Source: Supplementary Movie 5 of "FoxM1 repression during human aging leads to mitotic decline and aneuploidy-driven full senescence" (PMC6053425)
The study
The authors film dividing primary human dermal fibroblasts, grown at low passage from skin of male donors from newborn to over 80 years old, to ask how cell division compares across donor ages and what role the transcription factor FoxM1, which drives G2/M gene expression, has in it.

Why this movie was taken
It is the control of an experiment in which cells from old donors receive a lentivirus carrying either a constitutively active, truncated FoxM1 (FoxM1-dNdK) or nothing extra. This is one cell from an 87-year-old donor with the empty vector (label "HDF 87y empty vector"). Green is H2B-GFP (histone, marks chromosomes); red is α-tubulin-mCherry (microtubules). Single panel, spinning-disk confocal, maximum projection of z-planes, one time point every 90 s. The printed clock is min:s, from 00:00, labelled NEB (nuclear envelope breakdown), to 73:30. Some frames appear to be held or repeated. No scale bar is visible in the first and last frames.

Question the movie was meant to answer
How do the chromosomes and spindle of this control cell behave after nuclear envelope breakdown, and how long does each step take?

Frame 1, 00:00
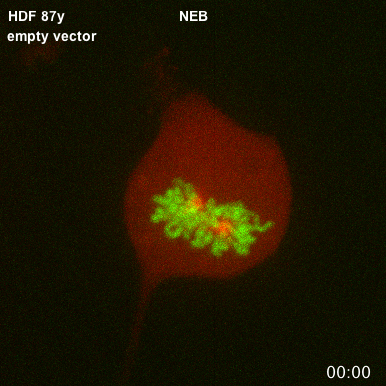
This dermal fibroblast from an 87-year-old donor is already in prometaphase, when it must turn a set of duplicated chromosomes and a pool of tubulin into a working spindle. Normally, two centrosomes nucleate microtubules, kinetochores capture them, and motors bring the chromosomes to the equator. Unattached kinetochores keep the spindle checkpoint active, delaying anaphase; once it is satisfied, APC/C triggers sister separation, and the cell then cleaves. FoxM1 supports this by driving G2/M genes; in other human cells it binds promoters for kinesin-5, CENP-E and PRC1, among others (PMC5355254). With only the empty vector, this cell shows how an old-donor cell divides on its own FoxM1, the baseline for the FoxM1-dNdK cells.

The nuclear envelope no longer holds tubulin out: tubulin among the chromosomes is as bright as in the cytoplasm, and the condensed arms, some looped outward, keep no smooth nuclear outline. Other fibroblasts filmed in this study still have that outline at the frame labelled NEB, so here breakdown probably came a little before this frame. Tubulin is concentrated at two foci, most likely the centrosomes with young asters, lying close together among the chromosomes in projection; no bipolar spindle is built yet. The short gap suggests the poles still have to move apart, although a tilted axis would also shorten it. The body is partly rounded, but a thin tail, probably a retraction fibre, still extends from it.

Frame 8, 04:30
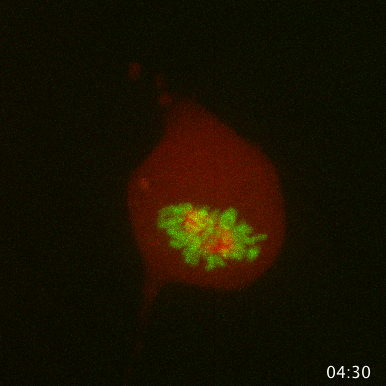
The cell has built a small bipolar spindle in among the chromosomes, with its poles only just beginning to move apart. At 01:30 the two tubulin foci are still separate asters; by 04:30 tubulin joins them in one continuous lens-shaped array about twice the earlier area, while their projected gap has widened by only about 15%. This fits microtubules growing from both centrosomes into the chromosome mass now that no envelope excludes them. A tilted pole axis could still hide separation in depth.

The chromosomes draw into a slightly tighter cluster around this array, with many blunt arms pointing outward and the earlier loops less evident. In other human cells, early prometaphase chromosomes form a similar rosette, with kinetochores held mainly along the sides of microtubules (PMC5832872) and chromokinesins pushing the arms away; that is probably happening here. No plate has formed, so many kinetochores are presumably not yet bioriented and the checkpoint remains on.

The tail has thinned and shortened as the cell continues to round up, retracting its old adhesions.

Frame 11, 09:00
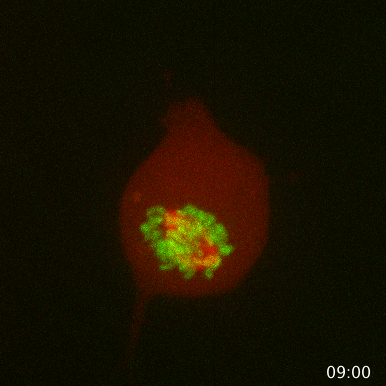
The small bipolar spindle now lengthens: its two tubulin-rich poles move steadily apart, widening their projected gap by roughly a third, and the lens of microtubules between them broadens too. Kinesin-5 sliding antiparallel microtubules apart is the likely driver, helped by growing kinetochore fibres. A spindle axis tilting into the imaging plane could account for part of the widening.

The chromosomes respond by drawing into a more compact, rounder cluster. Long arms that had stuck out are pulled in, and many chromosomes now flank the spindle, as if arranged around its body. In other human cells, a similar ring of chromosomes around the early spindle favours capture from both poles. Congression is far from finished, though: a group still lies beyond one pole and no plate crosses the axis. Those kinetochores are probably not bioriented, so at nine minutes the checkpoint should still be holding anaphase back.

Rounding remains incomplete, with the tail persisting and a blunt neck at the opposite end.

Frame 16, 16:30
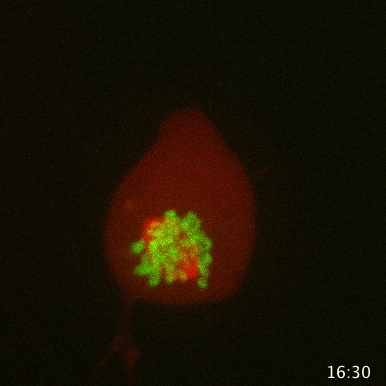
The cell is now slowly congressing its chromosomes on a spindle that has almost stopped lengthening. The projected gap between the poles grows by only about a tenth in seven and a half minutes, far less than before, so outward sliding is probably close to balanced by inward forces from kinetochore fibres and motors.

The chromosome group that lay beyond one pole gradually disappears from there, and that tubulin-rich pole now sits exposed at the edge of the mass. Those chromosomes probably moved round its flank toward the equator; in other human cells, dynein brings such chromosomes to the pole and CENP-E then carries them along microtubules. More of the H2B-GFP now spreads to either side of the pole-to-pole axis, a loose, broad band rather than a plate. At least one chromosome remains out past the other pole and another beside the exposed one. With such stragglers, the checkpoint is presumably still on at 16:30, and no sisters have separated.

The tail now swells and forks, while the opposite neck persists, so rounding is still incomplete.

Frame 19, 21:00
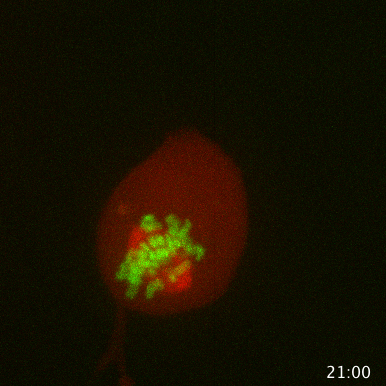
The cell is now gathering most of its chromosomes into a rough metaphase plate. The H2B-GFP mass narrows along the pole-to-pole axis into an irregular band across it, leaving both tubulin-rich poles clear on opposite sides. This suggests many sister pairs are now bioriented and balanced near the equator. The projected pole gap also widens by roughly a tenth, a little faster than before, unless the spindle has simply tilted further into the imaging plane.

Several chromosomes lag. One first curves around the outer side of the pole nearer the tail, then appears over its equator-facing side, probably carried inward by CENP-E along microtubules, though projection hides its depth. Another lies off the band near that tail-end pole, and a third sits beside the opposite, neck-end pole. These stragglers probably keep the checkpoint on; no sisters have separated at 21:00.

The blunt neck retracts as rounding continues, while the forked tail remains attached.

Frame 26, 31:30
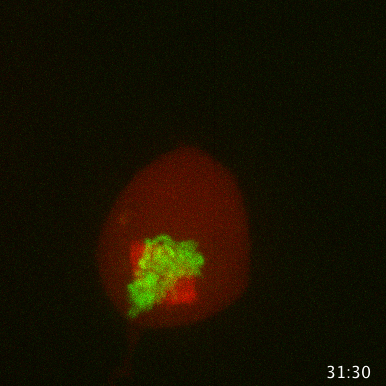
The cell finishes collecting its stragglers into a plate that stays thick and irregular. The chromosomes near the tail-end pole join the band by 22:30, and those around the neck-end pole move inward. The spindle lengthens until about 24:00, then holds. Both tubulin-rich poles stay clear, which suggests most sister pairs are bioriented.

The band is distinctly narrow at only one time point, 27:00. By 31:30 it is about as thick as at 25:30, spanning a little over half the spindle's length, and a few chromosome knots lie over the tail-end half-spindle at 28:30 and 30:00. Small changes in plate tilt could produce this: HeLa metaphase spindles can tilt by around 20° (PMC4949487), and the projected spindle shortens by about 5% after 27:00. Oscillating chromosomes or a few unstable attachments could contribute, but lasting loosening is not shown. Anaphase is unlikely, because no two sister masses are resolved and the projected pole gap is almost the same as at 21:00. The checkpoint is therefore probably still on, or only just being satisfied.

The spindle remains off-centre, near the tail. Small protrusions come and go at the neck end as it retracts, and the tail thins, so rounding is still under way.

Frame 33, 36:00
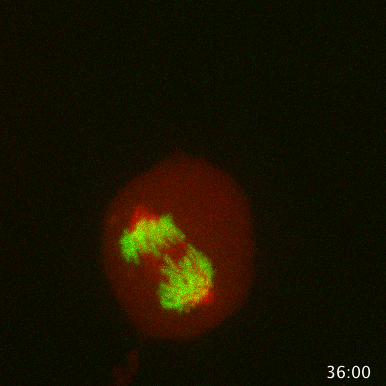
The cell has entered anaphase: its checkpoint has evidently been satisfied, and APC/C has presumably triggered securin and cyclin B1 destruction, letting separase cut cohesin. At 33:00 the chromatin is still one unresolved mass; by 34:30, which the authors mark as anaphase onset, it has opened up with internal gaps, and 90 s later two sister sets are distinct. The movie's NEB-to-anaphase time is therefore 34:30, resolved only to the 90 s interval.

The spindle elongates as the sisters part: it keeps its length until 33:00, then lengthens by about 20% by 34:30 and again by 36:00, about 45% in all, though tilt may contribute. Each set now sits against its tubulin-rich pole with arms trailing toward the equator, as expected when kinetochores lead. Tubulin signal between the sets is probably the early midzone. The sets nearly touch along one flank; trailing arms or overlap in projection could explain this, and no isolated laggard is evident.

The spindle axis also rocks, turning about 10° one way by 34:30 and some 20° back by 36:00, perhaps as astral microtubules pull on the cortex. The cell outline hardly changes, and no cleavage furrow is visible yet.

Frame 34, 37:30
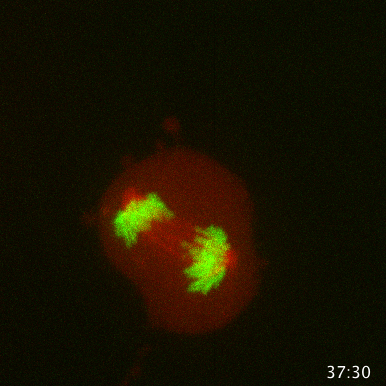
The cell is carrying its sister sets further apart and beginning to cleave. In 90 s the distance between the centres of the two H2B-GFP masses grows by roughly 40%, while the projected pole gap grows by only about a tenth. Spindle elongation therefore probably combines with further chromosome-to-pole movement and arm shortening, since both sets also become more compact. The near-contact along one flank has opened, favouring trailing arms or overlap over a persistent bridge; a few arms still point toward the equator, but no separate laggard is visible.

Tubulin now runs as faint fibres between the sets, the likely central spindle, where antiparallel microtubules slide and help concentrate RhoA activators. The cell edge indents on the flank beside the tail, with a slighter notch opposite, probably the start of an asymmetric RhoA-driven actomyosin furrow. Small blebs appear mainly around the neck-end pole, as expected if contraction raises internal pressure. The spindle axis swings back by about 20° in projection, reversing its last turn.

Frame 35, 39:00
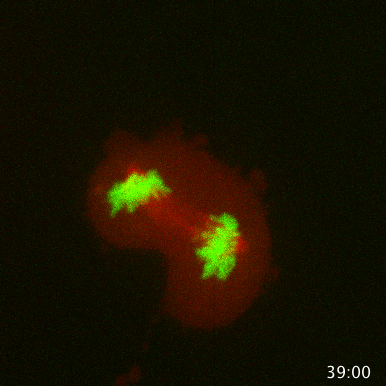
The cell is now in late anaphase and cleaving mainly from one side. In 90 s the tail-side flank goes from a shallow dent to a deep, sharp cleft, cutting its distance to the central spindle by about a third, while the opposite flank stays broadly convex and its earlier slight notch is no longer clear. A unilateral RhoA-driven actomyosin furrow is probable. The spindle may signal more strongly to the nearer cortex, or uneven attachment may resist ingression on the other side, as adhesion to the substrate does in HeLa cells (PMC4949487); the movie cannot separate these.

The sister sets move a further quarter or so apart, while the projected pole gap grows by only about an eighth, so both spindle elongation and movement toward the poles probably continue, more slowly than before. The spindle axis has almost stopped turning. Midzone tubulin is brighter and more bundled, consistent with PRC1-crosslinked microtubules, and no lagging chromosome or bridge is visible.

Blebs at the neck end enlarge and new ones appear along that flank, probably as contraction raises pressure and the cortex locally yields.

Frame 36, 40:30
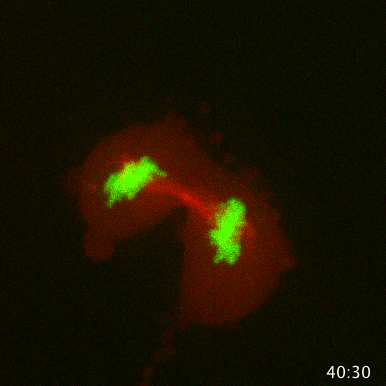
The furrow has now reached the central spindle, still advancing mainly from the tail side. In 90 s the cleft sharpens and its tip stops just short of the midzone, so the neck narrows by roughly 40%. The opposite flank, convex at 39:00, flattens and dips slightly, so it may be starting to ingress or simply being pulled in as the neck shrinks.

Tubulin condenses from a broad, loose band into one narrow, bright bundle, brightest beside the cleft tip. The actomyosin ring is probably gathering midzone microtubules already crosslinked by PRC1 and centralspindlin, while polar tubulin looks weaker. The bundle is a midbody precursor; the daughters still share a wide neck.

Segregation is slowing: the sister sets move only about 10% further apart and the pole gap grows by about 5%, as both sets compact into bars. One arm still points inward, without a bridge. A large new bleb on the neck-end daughter, beside the cleft, suggests contraction-driven pressure is still finding weak cortex.

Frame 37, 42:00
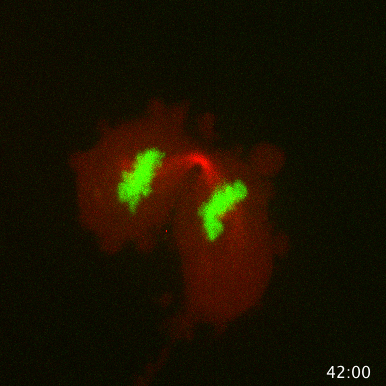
The one-sided furrow now pushes the central spindle ahead of it instead of stopping there. In 90 s the cleft tip advances to the far flank and bends the straight tubulin bundle into a sharp arch, leaving a neck roughly 60% narrower than at 40:30. The opposite flank now notches slightly; local contraction and passive pulling both remain possible. The bundle is brightest at its bend, consistent with crosslinked midzone microtubules being compacted there, but no discrete midbody is visible.

The daughters fold toward each other around this eccentric hinge, reducing the cleft to a slit. The sister sets come about 20% closer in a straight line, yet the path between them along the bent bundle is hardly changed. Chromosome segregation has therefore not reversed; the spindle has buckled, and both chromatin bars have turned with it.

The neck-end daughter's large bleb retracts while another swells on the tail-end daughter, probably showing cortical weak points shifting under contraction.

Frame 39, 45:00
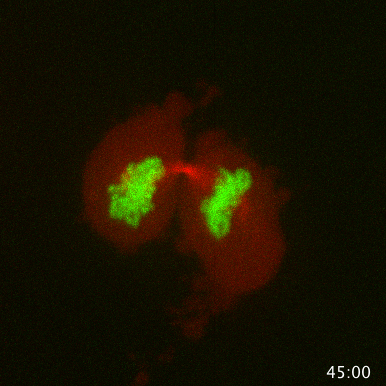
The daughters enter telophase as the furrow closes around the central spindle from both sides. The tail-side cleft hardly advances further, while the opposite flank deepens from a slight notch into a sharp cleft, leaving only a thin neck around the tubulin bundle. This makes active contraction there more plausible, though the tail-end daughter bulging up beside the neck could contribute. The bundle is shorter and less arched, as if the second ingression relieves the buckling; brightest in the neck, it is probably maturing toward a midbody. Abscission is not evident.

Both sister sets broaden, by about 60% in the neck-end daughter and nearly 40% in the other, and their H2B-GFP dims and becomes uneven. Chromatin is probably starting to decondense as phosphatases reverse Cdk1 phosphorylation, with nuclear envelope likely reassembling, although rotation of the flat sets could explain part of the broadening. Their separation changes little, so segregation is essentially finished. A tubulin focus persists at each old spindle pole, behind each set.

The neck-end daughter rounds and loses most of its outer blebs, and the tail-end daughter's large bleb retracts by 43:30, suggesting cortical tension is evening out.

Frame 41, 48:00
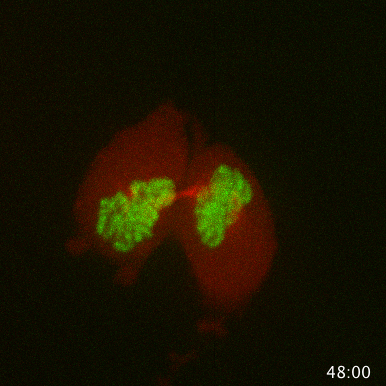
The daughters are settling into telophase, swelling their chromatin and compacting the bridge between them. Both H2B-GFP sets broaden at each step, covering about half as much area again by 48:00, and their signal dims as separate strands become visible. Their total H2B-GFP signal does not fall, so the dimming reflects spreading rather than bleaching. Equal growth in both daughters favours decondensation over the set rotation considered at 45:00, though some flattening may add to it. The still-distinct strands suggest decondensation is early.

The distance between the set centres hardly changes, so the visible bundle shortens largely because chromatin expands toward it. The bundle is now straight and unbroken, fanning out into each daughter from a bright, pinched waist, the likely midbody site; abscission is not evident. The tail-side cleft fills with faint tubulin beside it, but the bundle stays narrow, so daughters pressing together or overlapping in projection is likelier than furrow regression.

A large bleb on the neck-end daughter rises and retracts, and two blunt protrusions then appear beside the cleft. The tail-end daughter loses its blebs and elongates along the old tail. Cortical contraction is probably easing, with re-spreading perhaps beginning.

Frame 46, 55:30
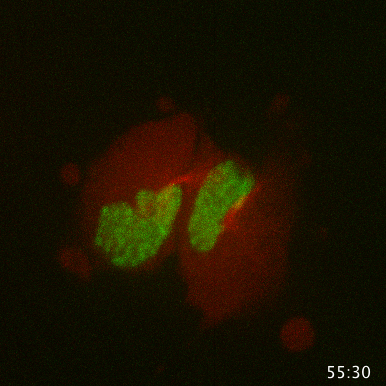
The daughters are rebuilding interphase nuclei while still joined, and their microtubule arrays now diverge. H2B-GFP strands blur into dimmer, more even chromatin with smoother outlines, as expected if decondensation continues inside re-forming envelopes, though no envelope marker confirms this. The neck-end nucleus broadens by about 30% and stays notched; the tail-end one becomes a smooth bean with roughly half that gain.

In the tail-end daughter, tubulin left at the old spindle pole, in the hollow behind the nucleus, expands sharply from 51:00. This is probably its centrosome nucleating interphase microtubules, with the nucleus moulded around it. In the neck-end daughter, the matching focus sits in the nuclear notch at 49:30 and then fades, while tubulin gathers over the lobe beside the bridge; its centrosome may have shifted, or this may be bridge microtubules.

The bridge bundle shifts to the neck-end side of the nuclei and tilts but never breaks, so abscission is not visible; the shift probably follows the daughters' movement.

The tail-end daughter spreads from 52:30, its outer side becoming broad and faint, probably thin lamella, as the old tail is absorbed. Round blebs keep appearing around both daughters, one apparently detached, so the easing of contraction suggested at 48:00 is incomplete.

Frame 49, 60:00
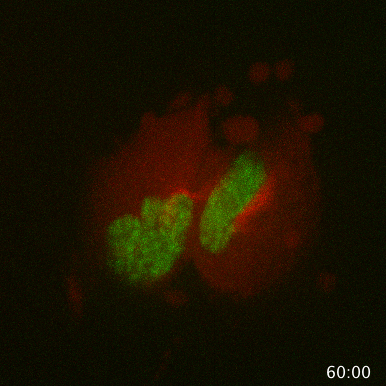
The daughters continue building interphase arrays, most clearly in the tail-end one, where tubulin on the nucleus's far side grows steadily from a thin strip into a broad fan. This strengthens the earlier reading of a centrosome nucleating microtubules there, although no marker identifies it. The tail-end nucleus lengthens by about 10% and the notch at its leading end closes. The neck-end nucleus grows by about an eighth and stays lobed, possibly because its chromosomes were enclosed in an uneven cluster. H2B-GFP dims further, but the total signal falls by only a few per cent, so decondensation explains this better than bleaching.

The intercellular bundle kinks at 57:00, then settles as a short arc over the neck-end nucleus, continuing as a fainter but traceable line to the tail-end daughter. The bridge is probably slackening as the daughters shift, and abscission has not occurred visibly.

The tail-end daughter retracts its pointed end while its opposite side spreads, so it is reshaping rather than spreading evenly. Blebs multiply there and near the bridge, showing that the cortex is still unsettled.

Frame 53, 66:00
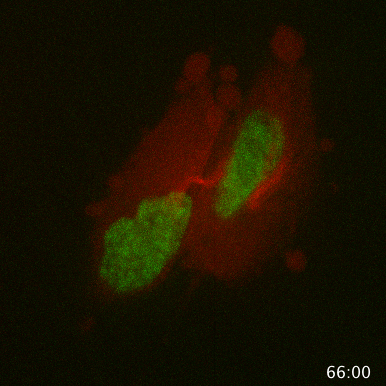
The daughters are re-spreading into parallel, elongated cells while still linked. Both extend toward the mother's former neck end, probably as new adhesions form and cortical tension becomes directional, and the dark gap between them there lengthens. The nuclear centres move roughly 50% further apart, mainly because the tail-end nucleus travels with its lengthening cell.

The tubulin bundle stays bright, thin and wavy from one nucleus to the other, so the bridge is intact but probably not taut; no abscission is seen.

The neck-end nucleus smooths and elongates, its notch becoming shallower as chromatin evens out, consistent with nuclear expansion. The tail-end nucleus widens at its leading end by 66:00, with a fainter lobe beside the main body. The tubulin fan beside it narrows into a curved band along its flank, perhaps microtubules aligning with the cell's new axis.

A large bleb between the daughters swells at 61:30 and shrinks back by 64:30, while others persist at the extending ends, so the cortex remains unsettled.

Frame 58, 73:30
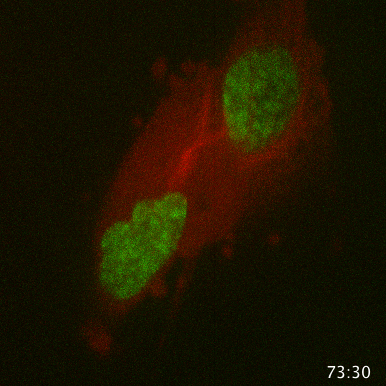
The daughters continue re-spreading as the tail-end one migrates away, with no visible abscission by the end of the movie, 39 min after anaphase onset. That is not unusual: adherent human BJ fibroblasts take 2–3 h to complete division after collection in mitosis (PMC5823655). The nuclear centres separate by roughly another 40%, almost entirely because the tail-end nucleus travels with its extending cell. That nucleus steadily changes from a narrow bean to a broad oval with about 40% more projected area. Nuclear import and chromatin decondensation probably contribute, but flattening or rotation could too.

The bridge bundle lengthens and loses its waviness, as if drawn out. By 73:30 it is brightest and broader near the neck-end daughter's nucleus, where a second tubulin line follows that cell's edge; interphase microtubules may now overlap the bridge. The band beside the tail-end nucleus shortens and fades into a diffuse array.

The neck-end nucleus keeps the smoother, elongated outline it had gained by 66:00, with a shallow notch and almost no further growth; uneven envelope assembly or cytoskeletal pressure could maintain the notch. Blebs generally become smaller, suggesting cortical contraction is easing.

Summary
A dividing fibroblast must attach every sister pair to both spindle poles before the checkpoint permits separation, then cleave between the sets. At the frame labelled NEB (00:00), this 87-year-old donor's cell already had condensed chromosomes, tubulin among them and two nearby tubulin foci, probably centrosomes. A small bipolar spindle had formed by 04:30, and its poles moved apart mainly between 04:30 and 09:00 and again between 16:30 and 24:00. The chromosomes congressed slowly, forming a rough plate with stragglers at 21:00 that stayed thick until anaphase onset at 34:30, presumably triggered by APC/C. The spindle then lengthened and the sister sets separated quickly, and a furrow appeared at 37:30. It cut in mainly from the flank beside the tail, buckled the central spindle at 42:00, and met a second ingression by 45:00. Chromatin then spread and dimmed with little loss of total signal, consistent with decondensation, while tubulin arrays regrew and the daughters re-spread. A tubulin-containing bridge was still visible at 73:30, so abscission was not seen. FoxM1 activity itself was not visible.

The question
The movie answers this partly. Chromosomes and spindle can be followed throughout, and labelled NEB to anaphase onset took 34:30, within the 90 s sampling, shown by the frames from 00:00 to 36:00. The true time may be slightly longer, because the envelope barrier had already gone in the first frame. A bipolar spindle took about 4.5 min and a rough plate about 21 min; the end of congression is uncertain because the plate stayed irregular and may have tilted. Anaphase onset to a visible furrow took about 3 min (34:30–37:30), and to a thin neck about 10.5 min (45:00). Early decondensation was evident by 48:00. No abscission was seen in the 39 min filmed after anaphase onset. No lasting bridge or isolated lagging chromosome was evident. In the paper's other movies a neonatal cell took 21:00, a FoxM1-dNdK cell of this donor age 27:00, and two other 87-year cells 28:30 and 60:00. This cell is slower than the first two, but single cells cannot establish an effect of age or FoxM1.

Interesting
The plate stayed thick for over 10 min before anaphase, narrowing clearly at only one time point (27:00). A small change in tilt could explain that, so loosening is not shown; chromosome oscillation or a few unstable attachments remain possible. Confidence is low. Kinetochore and centrosome markers tracked in 3D, with a Mad2 reporter, would separate these.

The furrow was strongly one-sided and bent the central spindle before the other side ingressed. The spindle had lain off-centre near that cortex, so closer signalling is possible, as is uneven adhesion. The FoxM1-dNdK cell's bundle also bends away from a deeper cleft, so this is not peculiar to the control. The asymmetry is clear; its cause is not. A RhoA or myosin reporter in cells on micropatterns, with laser-cut retraction fibres, would test both.

The daughters diverged. The one on the tail side built a large tubulin array behind its nucleus, which became a broad oval. The other lost its old pole focus by 51:00 and kept a lobed nucleus, notched where that focus had sat. Centrosome position, uneven envelope assembly or viewing angle could explain this. The difference is clear, its meaning uncertain. Centrin, lamin and BAF reporters in 3D and longer filming would show whether it persists, and nocodazole added after telophase would test microtubule pressure.

